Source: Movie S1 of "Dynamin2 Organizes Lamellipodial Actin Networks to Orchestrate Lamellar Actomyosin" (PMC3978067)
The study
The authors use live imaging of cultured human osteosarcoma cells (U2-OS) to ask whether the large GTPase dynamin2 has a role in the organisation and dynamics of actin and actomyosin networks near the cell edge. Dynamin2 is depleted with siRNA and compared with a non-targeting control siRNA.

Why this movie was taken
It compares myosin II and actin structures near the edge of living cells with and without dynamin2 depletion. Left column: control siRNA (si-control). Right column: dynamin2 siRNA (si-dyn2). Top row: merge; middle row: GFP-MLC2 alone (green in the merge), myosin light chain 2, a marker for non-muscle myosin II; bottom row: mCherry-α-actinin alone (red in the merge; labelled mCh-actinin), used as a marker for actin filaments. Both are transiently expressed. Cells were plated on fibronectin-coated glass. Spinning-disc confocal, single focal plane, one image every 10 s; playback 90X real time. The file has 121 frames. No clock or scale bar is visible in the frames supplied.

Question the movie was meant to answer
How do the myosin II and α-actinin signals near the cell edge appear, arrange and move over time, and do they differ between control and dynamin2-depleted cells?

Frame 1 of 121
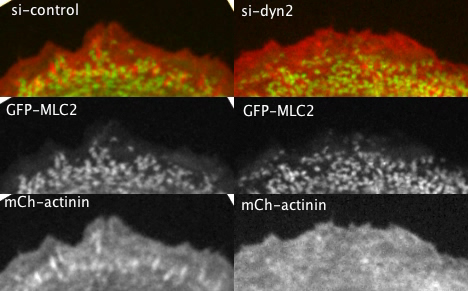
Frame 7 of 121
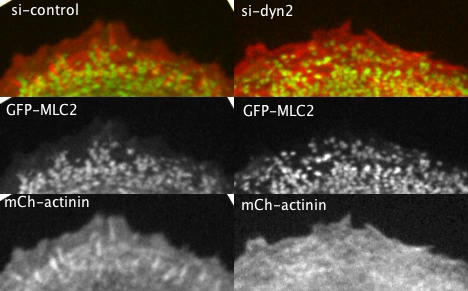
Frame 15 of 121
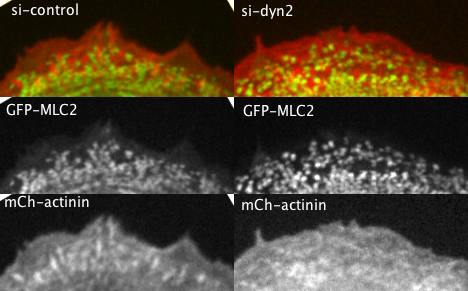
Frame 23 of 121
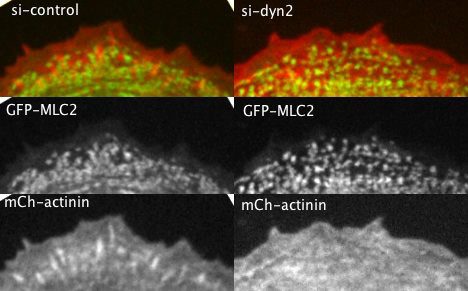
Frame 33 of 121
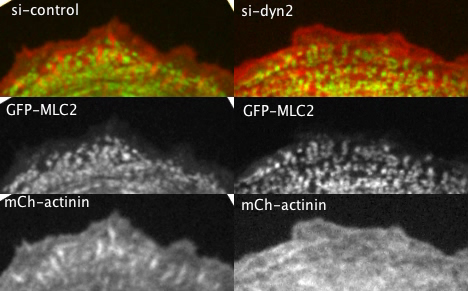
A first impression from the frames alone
Myosin-poor gaps open twice, both times when rearward flow is fast. Seen: a gap parallel to the edge opens in the first minutes and moves inward. A second, longer one opens at about frames 76-88, moves inward and is broken up by about frame 111. Flow is fastest in the first minute, slows toward frame 45 and speeds up again before the second gap. No comparable long gap is seen in the control. Inference: assembly near the edge may be limited or come in bursts, so fast flow tears or outruns the supply. Alternatively, a burst of contraction inside pulls the inner field away, or local disassembly clears the zone. Two events cannot establish a rhythm.

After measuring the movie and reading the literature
Uneven inward flow stretches open myosin-poor gaps
In one dynamin2-depleted cell, myosin-poor gaps opened twice near the edge where the inner myosin field moved inward faster than the outer rows; a second depleted cell showed no such gap, so this cannot be tied to losing dynamin2.

The first reader saw the punctate myosin field of a dynamin2-depleted cell part twice, parallel to the edge, while flow was fast. The gaps are real, but they come from one cell: of two depleted cells with labelled myosin, one shows them (S1) and one does not (S8). No role of dynamin2 follows.

Seen: strongly myosin-poor area is high in frames 7-18, nearly absent in 31-78, and peaks at about 4% around frame 93. Gap 2 reaches about 49 x 11 pixels, roughly 5 x 1 micrometres. The control in the same movie has none at this threshold. Alpha-actinin remains at 80-84% of its inner level and gap 2 opens before the intensity dip, so focus and lamp changes do not explain it. Inner flow falls from about 0.85 to 0.27 pixels per frame, then rises to 0.60 at frames 79-84.

Both gaps open where flow is uneven. The outer border of gap 2 moves 4 pixels while the inner border moves 13. Strips followed with the flow widen 1.8-2.0 times at gap 2, keeping 69-79% of their myosin; the best two at gap 1 widen 1.9 times and keep all of it, though a neighbouring strip falls to 87%. In a scan of 1800 strips, 22 thin below 0.6, essentially all one event; in the control 0 of 1800 do. By eye, puncta separate; they were not tracked individually.

Several results limit this. Over the whole cell, thinning follows divergence at half the slope expected from pure stretching, and neither speed nor divergence predicts gap growth beyond chance at zero lag. The second depleted cell has a similar gradient without a long gap, although a near-stationary bundle may distort that measurement. Stretching therefore seems to need poor refilling as well: the median strip gains 24% myosin in 20 frames, whereas gap 2's core loses some. Speed alone is a poor guide, since flow is fast again in frames 115-120 while gaps shrink.

Untested: adhesion, force, and why the outer rows lag. The cell edge receded and then stalled near frame 78; a causal link is only inferred. Gap 1 is no larger than an inter-arc gap in the S8 control. S8 is made from z-stacks and partly hazy, so its negatives are weak.

The paper reports faster, irregular flow; its Figs 1A and 1C contain the gaps without comment. The nearest outside paper opened describes arcs fusing, not parting. New is one measured case in one cell; interest is modest.

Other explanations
LOCAL DISASSEMBLY: about 12% as main cause. For: gap-2 core loses 21-31% of MLC2. Against: total is kept in two gap-1 bands; only 1 of 1800 bands has total below 0.6; puncta appear to separate by eye. Decisive test, tracking or photoconversion of puncta, not run.
SUPPLY SHORTFALL: likely contributor (about 65%), not sufficient alone. The median band in this cell gains 24% in 20 frames, the gap-2 core loses MLC2, and the S8 si-dyn2 cell carries a gradient without a gap. Births of puncta were not counted.
SPEED ITSELF: weaker than first proposed. Speed is 0.58 px/frame in frames 115-120 while gaps shrink; speed vs gap growth r 0.34 is within the null (0.47 at a 5-frame lag also within the zero-lag null); the dyn2-K5E5 cell flows at 0.38-0.50 px/frame, nearly uniform across rows, with no long gap (S8 pixel size not checked).
INNER CONTRACTION BURST: compatible, untested; the inner field compresses 6-7% but force was not measured.
FOCUS, LAMP, BLEACHING: about 3%.
ORDINARY SPACING BETWEEN ARCS: about 35% for gap 1, whose size matches a gap in the S8 control (117 px2, 27 px long); low for gap 2.

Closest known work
PMC3978067 (source, opened): same cell; faster and irregular flow reported. Gaps visible in Figs 1A and 1C, not described. This is the nearest.
PMC4714978 (opened, passages only): nearest outside paper. U2OS transverse arcs flow inward and fuse laterally; no opening of myosin-poor gaps in the passages read. Left as new: the measured stretching of the zone between outer and inner myosin rows, in one cell.
Abstracts only, not opened: PMC8553091 (filament model with a clutch that makes arcs); PMC11118565 (stress-fibre rupture and repair); PMC5783953 (active elastomer theory of pulsation and flow).

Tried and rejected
Wide material bands missed the gap-1 core (density about 1, width up 5-10%; density 0.86-1.0); finer bands placed on the gap found it. Those bands were placed knowing where the gaps are; the 1800-band scan was not. Zero-lag correlations of speed or divergence with gap growth did not beat circular shifts. Alpha-actinin flow was too noisy to serve as independent proof. No rhythm can be tested with two events. Searches match titles and abstracts in the open part of PMC only, so absence in print is weak.

